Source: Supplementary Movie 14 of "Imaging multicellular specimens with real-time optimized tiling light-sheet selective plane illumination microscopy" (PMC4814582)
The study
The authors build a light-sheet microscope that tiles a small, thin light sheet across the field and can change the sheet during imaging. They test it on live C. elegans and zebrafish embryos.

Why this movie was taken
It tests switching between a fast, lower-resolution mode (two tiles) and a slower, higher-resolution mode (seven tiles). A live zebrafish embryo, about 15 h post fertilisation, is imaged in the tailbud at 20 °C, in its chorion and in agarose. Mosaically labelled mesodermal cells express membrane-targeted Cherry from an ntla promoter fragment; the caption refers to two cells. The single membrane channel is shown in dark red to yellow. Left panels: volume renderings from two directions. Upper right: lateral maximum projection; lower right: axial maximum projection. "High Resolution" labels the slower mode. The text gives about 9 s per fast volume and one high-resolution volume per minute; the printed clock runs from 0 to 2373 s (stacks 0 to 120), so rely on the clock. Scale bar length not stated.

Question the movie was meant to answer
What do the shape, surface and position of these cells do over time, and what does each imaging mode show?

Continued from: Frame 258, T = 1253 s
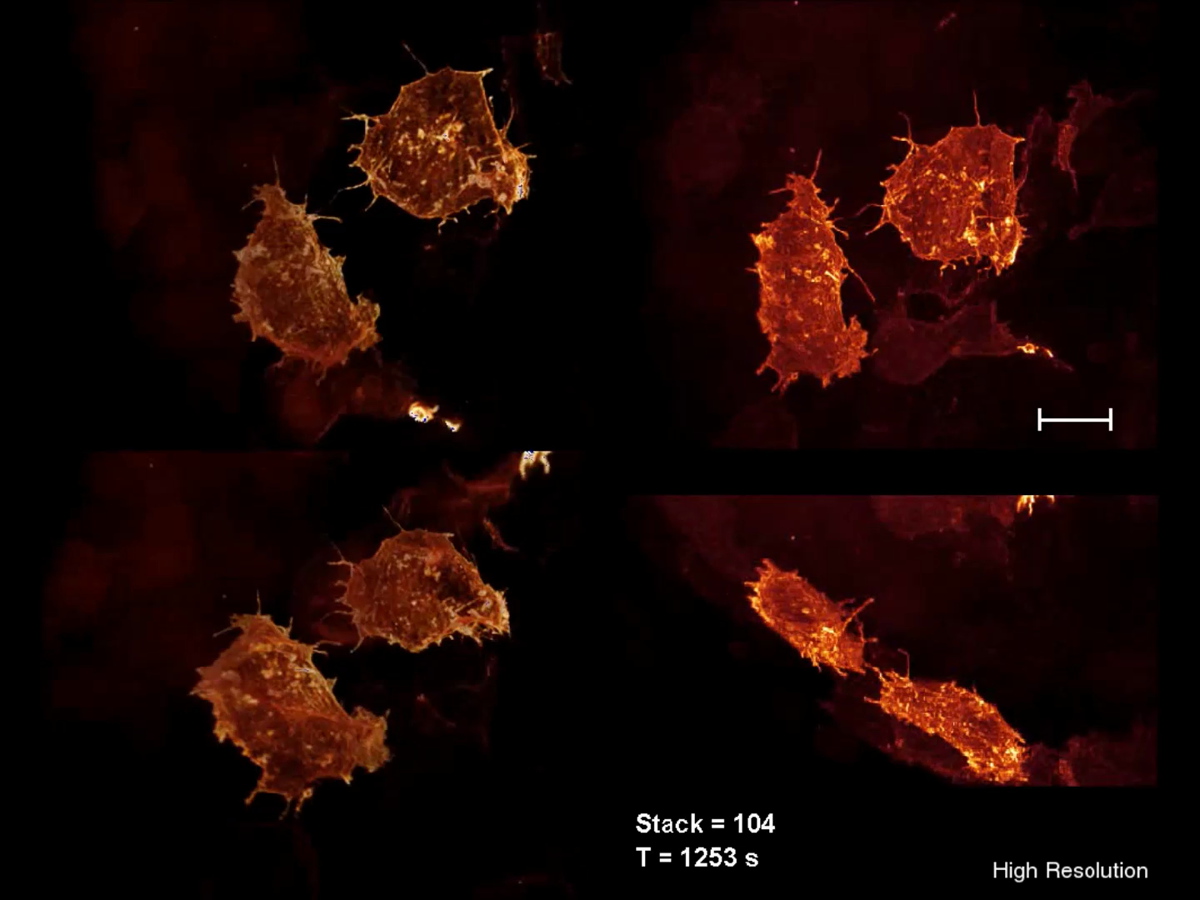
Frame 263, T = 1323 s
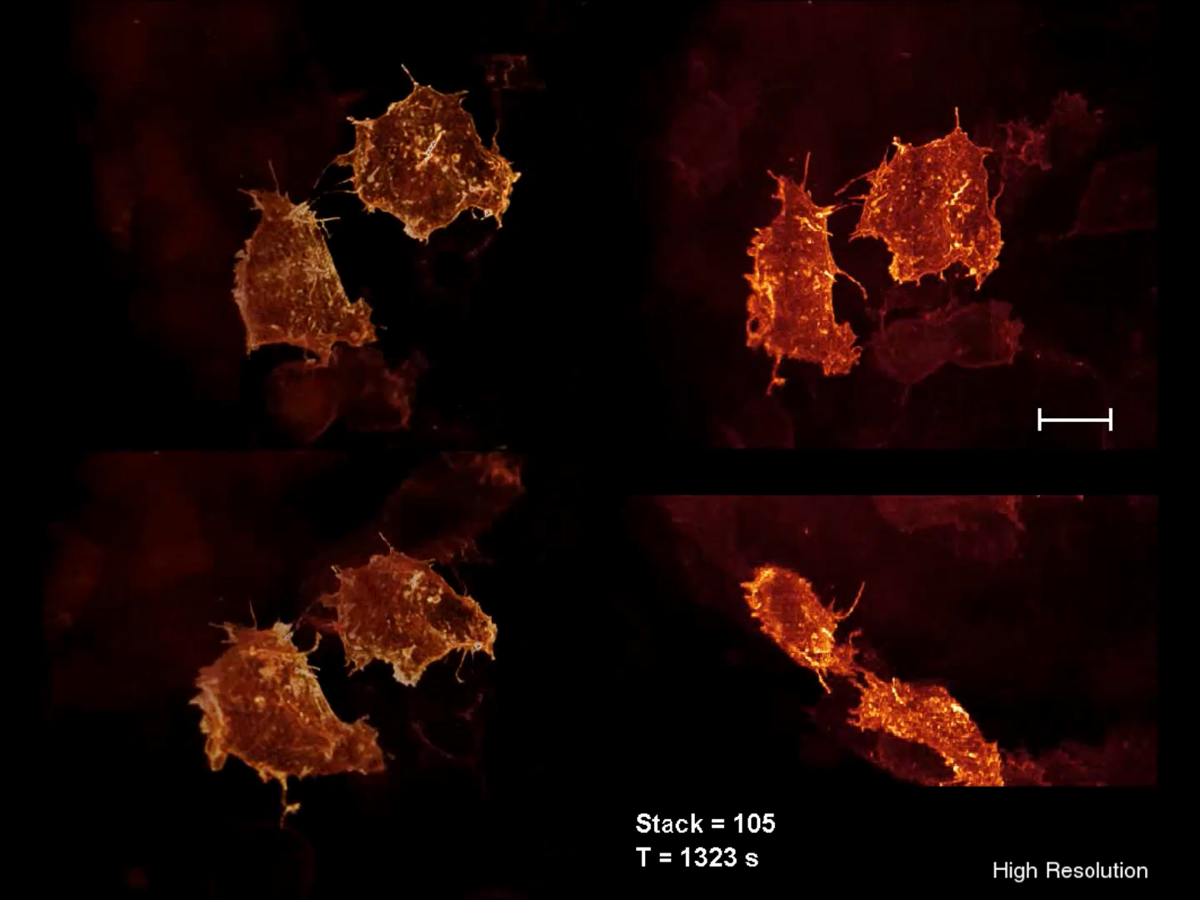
The two cells turn back toward each other, so any separation was not final. The upper cell draws a pointed corner toward its neighbour's upper lobe, and fine filopodia from both cells now interleave or nearly meet across a narrower gap; the axial projection also shows their ends closer. One slender thread is again almost continuous between them. Overlap in projection cannot prove contact, and with 70 s between volumes this could be a new encounter or the old link, thinned but never lost. Renewed filopodial probing could let adhesion receptors re-engage.

The upper cell becomes more angular as the ruffles at its lower outer corner shrink and a blunt lobe grows from its lower margin, weakening the idea of steady rounding. The lower cell flattens its base, hollows the flank facing the gap, and extends a thin, knobbed process below, perhaps a new probe or a retraction fibre.

The faintly labelled neighbour below loses its tapered tail and becomes blunt. The very bright fragments are not seen in this volume; because they lay at its edge, they may simply have moved out of it.

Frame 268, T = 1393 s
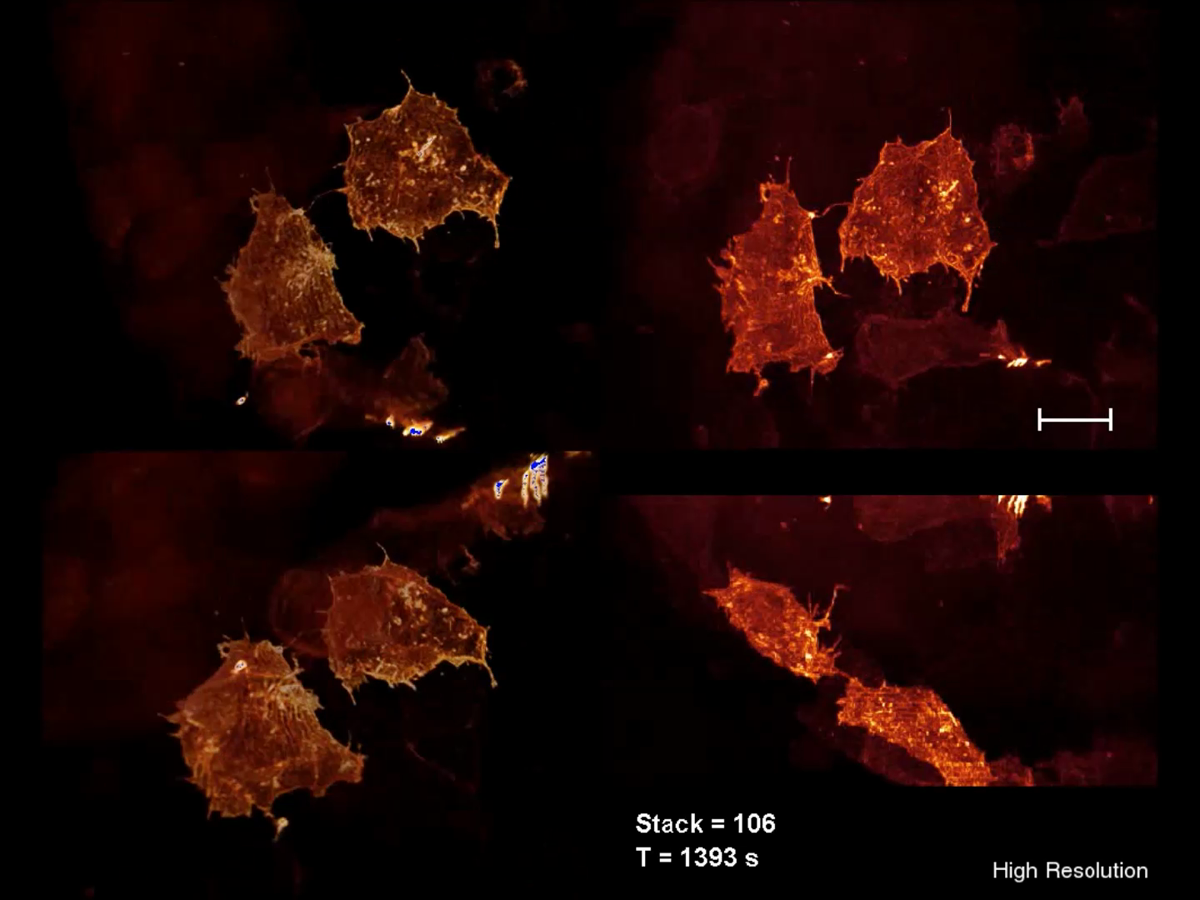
The two cells keep probing each other without rebuilding a broad contact. The interleaved filopodia of the last volume are replaced by one slender thread that spans the gap in the lateral projection and in one rendering. The brief filopodial encounter has therefore not matured into a visible seam, though the thread could be a new contact or a survivor of the old tether.

Both cells remodel more on their free sides. The upper cell withdraws its blunt lower lobe, leaving an arched margin with thin spikes, and draws its lower outer corner into a tail, as expected when cortex retracts between a few holding points. The lower cell spreads a spiky flank away from its neighbour and sharpens its base. Its knobbed process shortens, favouring a retracting fibre over a lasting probe.

The faint cells shift with the pair, by about 0.4 of the scale bar since 1253 s, suggesting tissue or embryo movement rather than migration. The very bright fragments are again present at the volume's edge, so they may move in and out of the imaged volume.

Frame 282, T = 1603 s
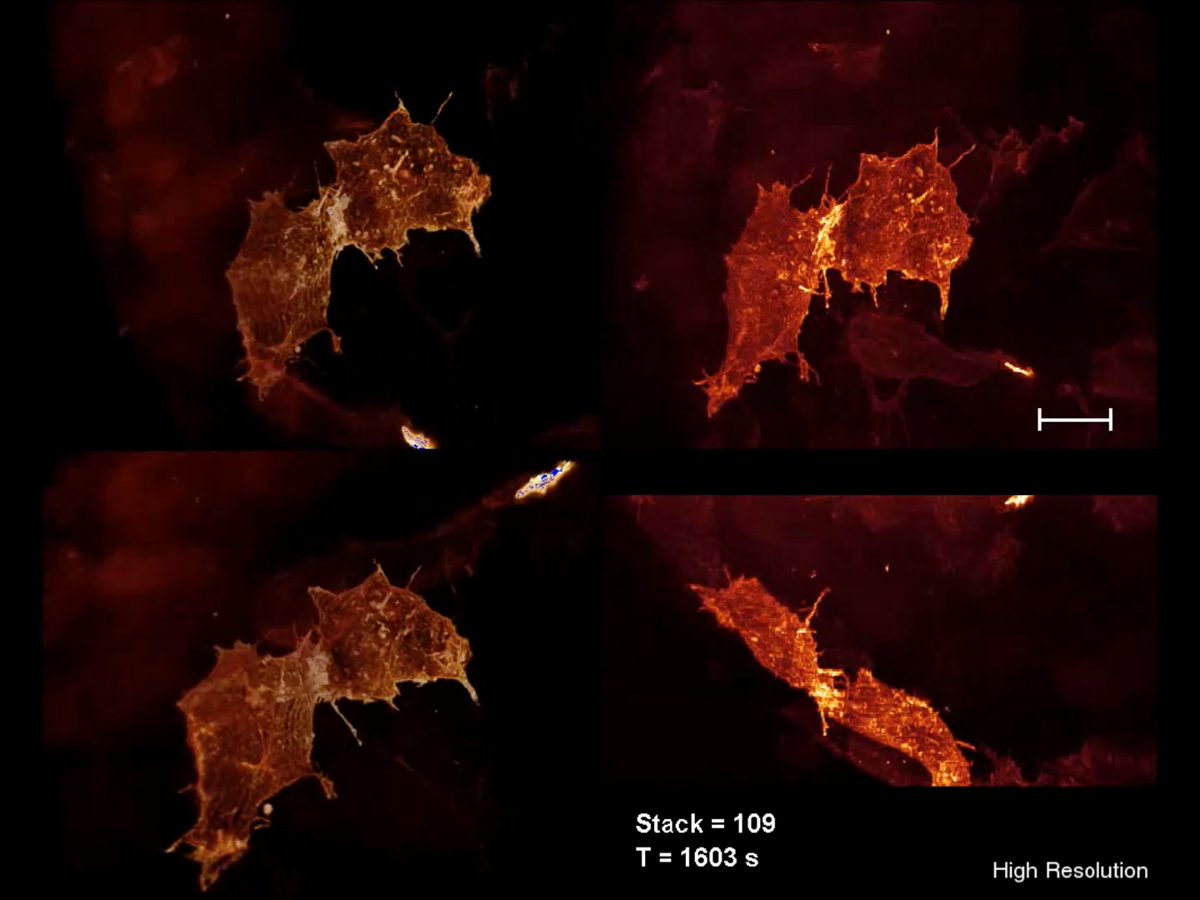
The two cells rebuild a broad contact, so the probing has matured into renewed attachment. The slender link is joined by a short, pointed connection by 1463 s, then replaced by several bridges with small gaps between them at 1533 s, and by a bright, folded seam at 1603 s. Both renderings and the axial projection show the cells joined, with fine filopodia crossing the junction. This sequence resembles the filopodial zippering described in other tissues: multiple protrusions bring membranes together, and receptors could then stabilise them. Classical cadherins, unlabelled here, are good candidates, since they are required for tailbud elongation in zebrafish and N-cadherin is expressed in tailbud mesoderm (PMC2231375). Two overlapping membranes probably account for much of the brightness.

The lower cell elongates as its base draws into a tapered tail by 1463 s, near the earlier knobbed process, which weakens my retraction-fibre reading. Its spiky free flank smooths, suggesting that protrusion is shifting to its ends. The upper cell edges toward its neighbour but keeps its corner tail and arched margin. The bright fragments remain at the edge of the imaged volume, beside the tail of the faint neighbour.

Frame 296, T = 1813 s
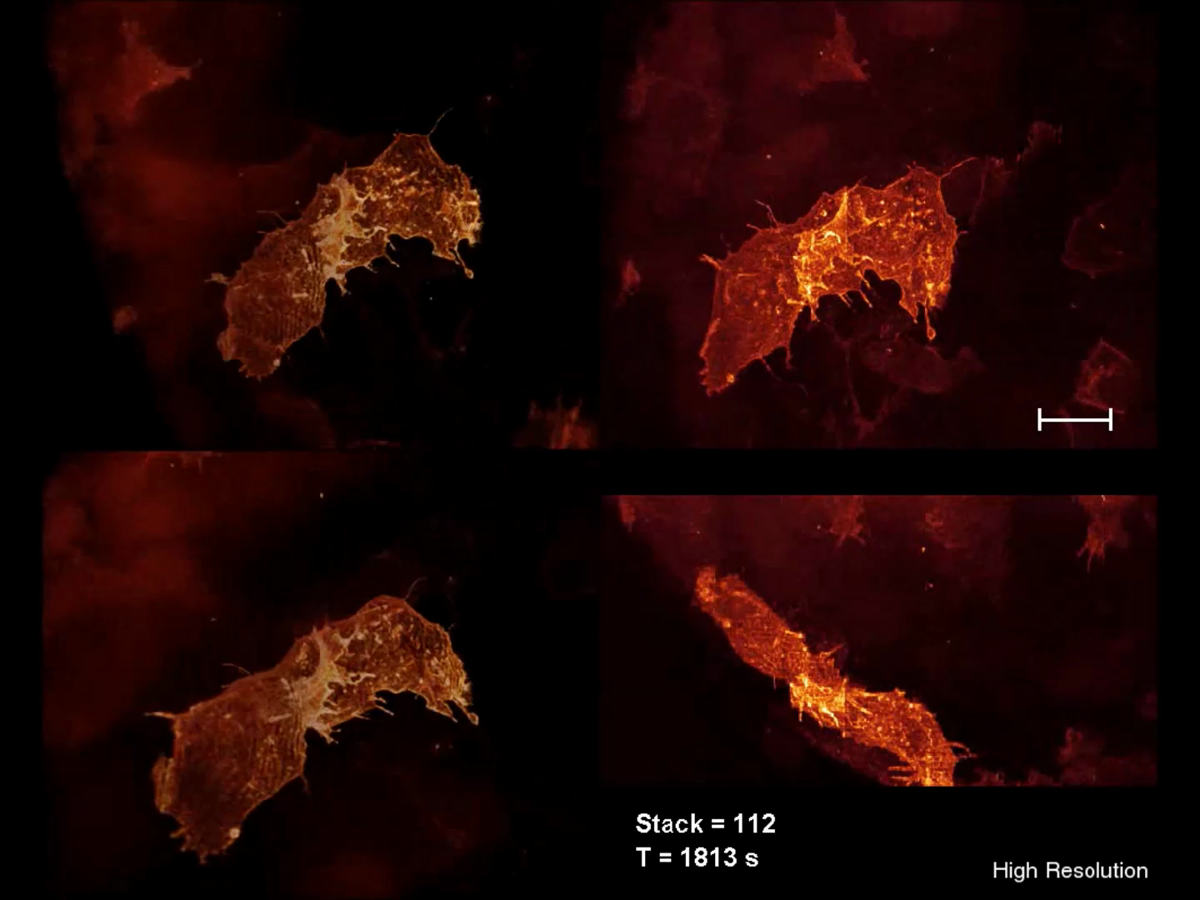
The two cells enlarge their renewed contact by spreading over one another rather than just meeting edge to edge. The narrow seam widens by 1673 s. At 1743 s a bright, fan-shaped membrane sheet lies across the junction, and by 1813 s it has become branching ridges and fingers reaching over the upper cell. The lower cell probably sends out this sheet, but with both membranes carrying Cherry its owner is uncertain. The notch on the pair's outer side fills into an almost continuous contour, and the axial projection shows a thicker bright junction. Wider overlap would give adhesion receptors more area to engage, though brightness alone does not prove stronger adhesion.

The lower cell shortens and blunts its tail, so that elongation was temporary. The upper cell hollows its lower margin further, while its corner tail becomes a thin, knobbed process, consistent with contraction between attached ends. From its outer end it also sends a long fine filopodium toward a dim neighbour. The very bright fragments have largely gone by 1673 s, perhaps because they have left the imaged volume.

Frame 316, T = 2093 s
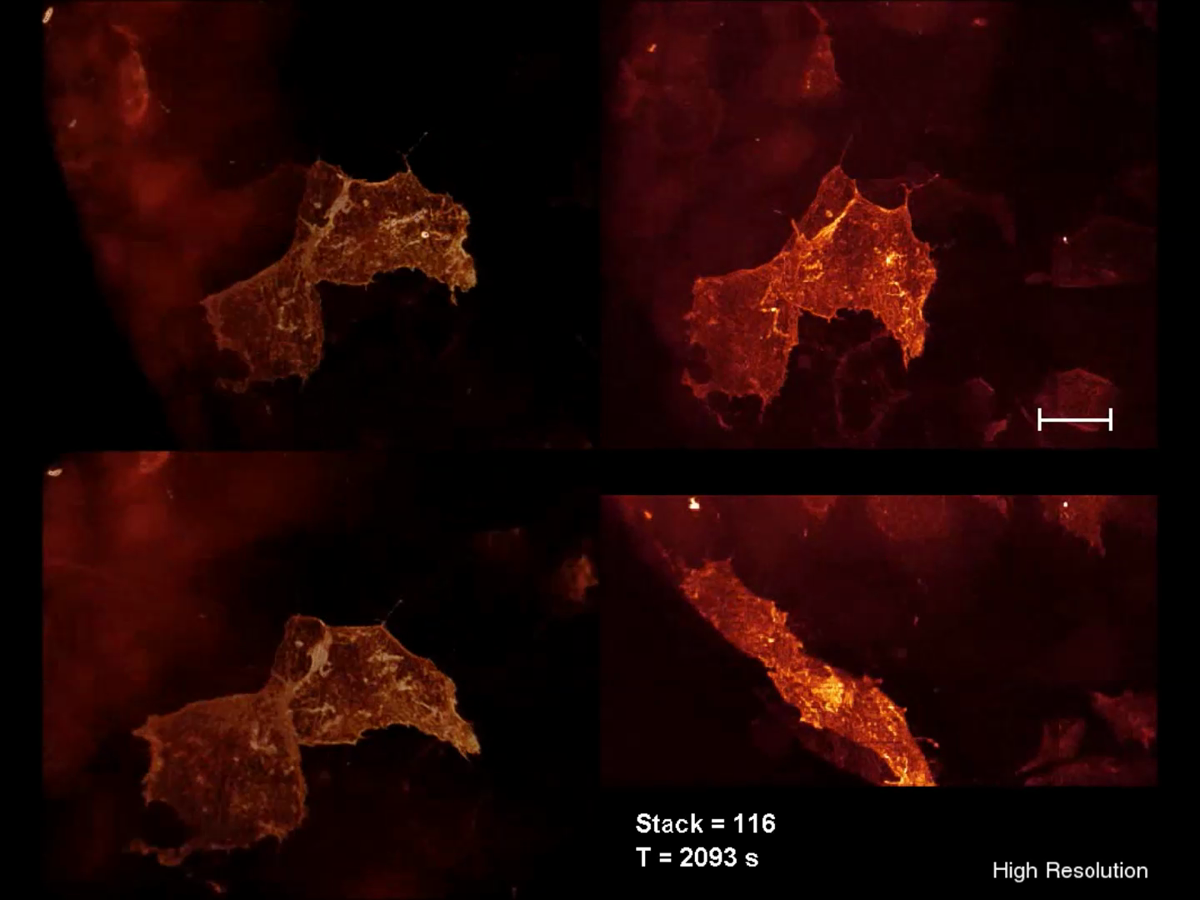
The two cells stay attached but reorganise their junction: seen from the side, the ruffled overlap becomes a narrower boundary, and the lower cell now seems to slide along its neighbour. The branching ridges collapse into an oblique band by 1883 s, sharpen into a straight ridge by 2023 s, then thin and dim by 2093 s. Protrusive folds are probably being withdrawn as the contact settles. The axial projection still shows a broad, bright junction at 2093 s, so the cells may keep overlapping in depth even as the folds disappear. From 1953 s a pointed lobe rises beyond the seam on the pair's outer side. It appears continuous with the lower cell through a narrow waist, supporting that cell as the source of the earlier sheet, although a fold of the upper cell is possible.

The upper cell retracts the fingers along its arched margin and thickens its corner tail, while its outer edge becomes concave between points bearing filopodia, as expected under cortical tension. The lower cell broadens, then hollows its base by 2093 s, leaving thin rims that suggest retraction between remaining attachments.

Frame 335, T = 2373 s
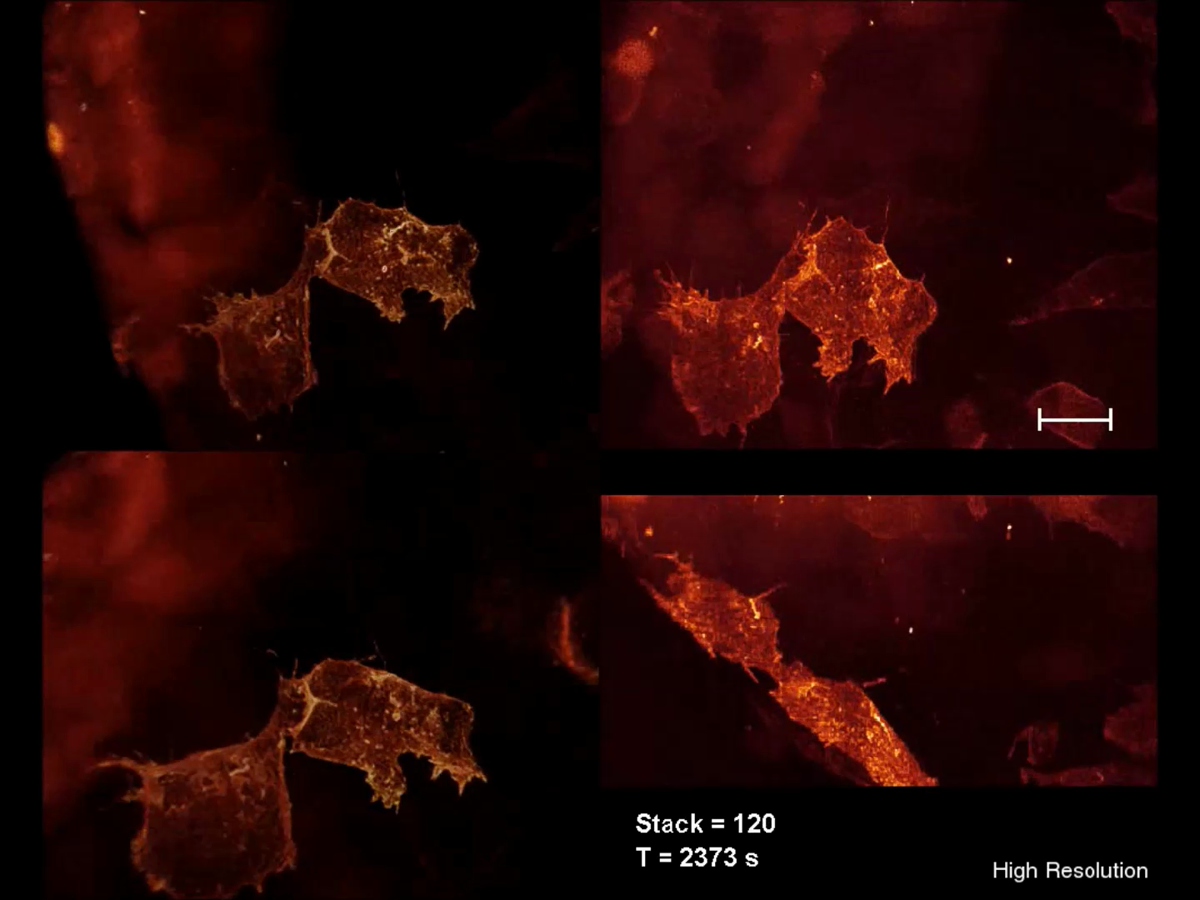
The two cells thin their contact again, so the junction that looked settled at 2093 s was still being remodelled. The lower cell draws its upper part into a narrow neck that reaches along its neighbour's flank, and by 2303–2373 s the axial projection pinches to a waist there. The pointed lobe beyond the seam shrinks into this neck, which supports the lower cell as its source but weakens my idea that the cell was sliding forward. Cortical retraction around a persistent attachment is a likely cause.

Protrusion shifts to free margins. The lower cell builds a tuft of filopodia at its outer corner from 2163 s, away from its neighbour, while its hollowed base fills and rounds. The upper cell bulges its outer edge and, between 2303 and 2373 s, pushes a spiky lobe from its arched margin beside the corner tail.

Faint neighbours beside the pair shift the same way and by a similar amount, suggesting tissue or embryo movement. The movie ends with the cells still linked, having drawn apart to a thread or less and reattached without clear migration.

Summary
Tailbud mesodermal cells remodel their surfaces quickly, and here two neighbours repeatedly remake their contact without clear migration. Membrane-Cherry shows a cohesive pair at 0 s, joined at a bright seam and bearing filopodia, ruffles and long processes that change within tens of seconds. A gap opens in the lower half of the seam by 253–271 s. The strand across its middle parts between 505 and 515 s and a finer one below it by about 640 s, leaving a tether at the upper end of the old contact. A thread still spans the gap at 1183 s, when the cells are farthest apart; at 1253 s it is broken or too thin to see. Filopodia from both cells interleave at 1323 s, one thread spans the gap at 1393 s, several bridges form by 1533 s, and a folded seam returns by 1603 s. Membrane overlap widens to 1813 s, its folds narrow to a ridge by 2023 s, and the contact thins again as the lower cell forms a neck by 2373 s. Actin protrusion, cortical tension and cadherin adhesion probably drive this cycle, but none is labelled.

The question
The movie answers this partly. Shape and surface change are clear: the cells part (253–1253 s), rejoin (1323–1603 s) and remodel again (to 2373 s). Position is less certain, because faint neighbours beside the pair shift the same way, which suggests tissue or embryo movement. The fast volumes, through 894 s, follow the gap opening, bridges parting and short-lived processes. The high-resolution volumes, from 973 s, show fine filopodia, surface ridges and clearer faint neighbours, but 70 s spacing misses what happened to the last thread. The modes recorded different periods, so added detail cannot be fully separated from real change. Two cells fit best, especially at 1253 s.

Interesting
The cells rebuild a broad contact within about six minutes of their weakest link (1253–1603 s), through filopodia at facing ends. Tailbud contacts may be reversible, with filopodia, or a tether that never quite broke, seeding new adhesion. I am confident of the rejoining but not of complete separation. Classical cadherins are required for zebrafish tailbud elongation (PMC2231375), so faster high-resolution imaging with tagged cadherin, plus filopodial inhibition, would test this.

The upper cell keeps an arched margin between a corner tail and other points for much of 1393–2373 s. Contractile cortex may be pulling between unseen anchors. I am moderately sure of the geometry, but the tension is a guess. Laser cuts at the margin, with myosin and matrix labels, would test it.

The lower cell protrudes from a free corner as its contact thins (2163–2373 s). Contact may locally suppress protrusion, but ruffles at the junction at 1743–1813 s argue against a simple rule, so my confidence is low. Mapping actin and Rac activity against contact area in many pairs would test it.

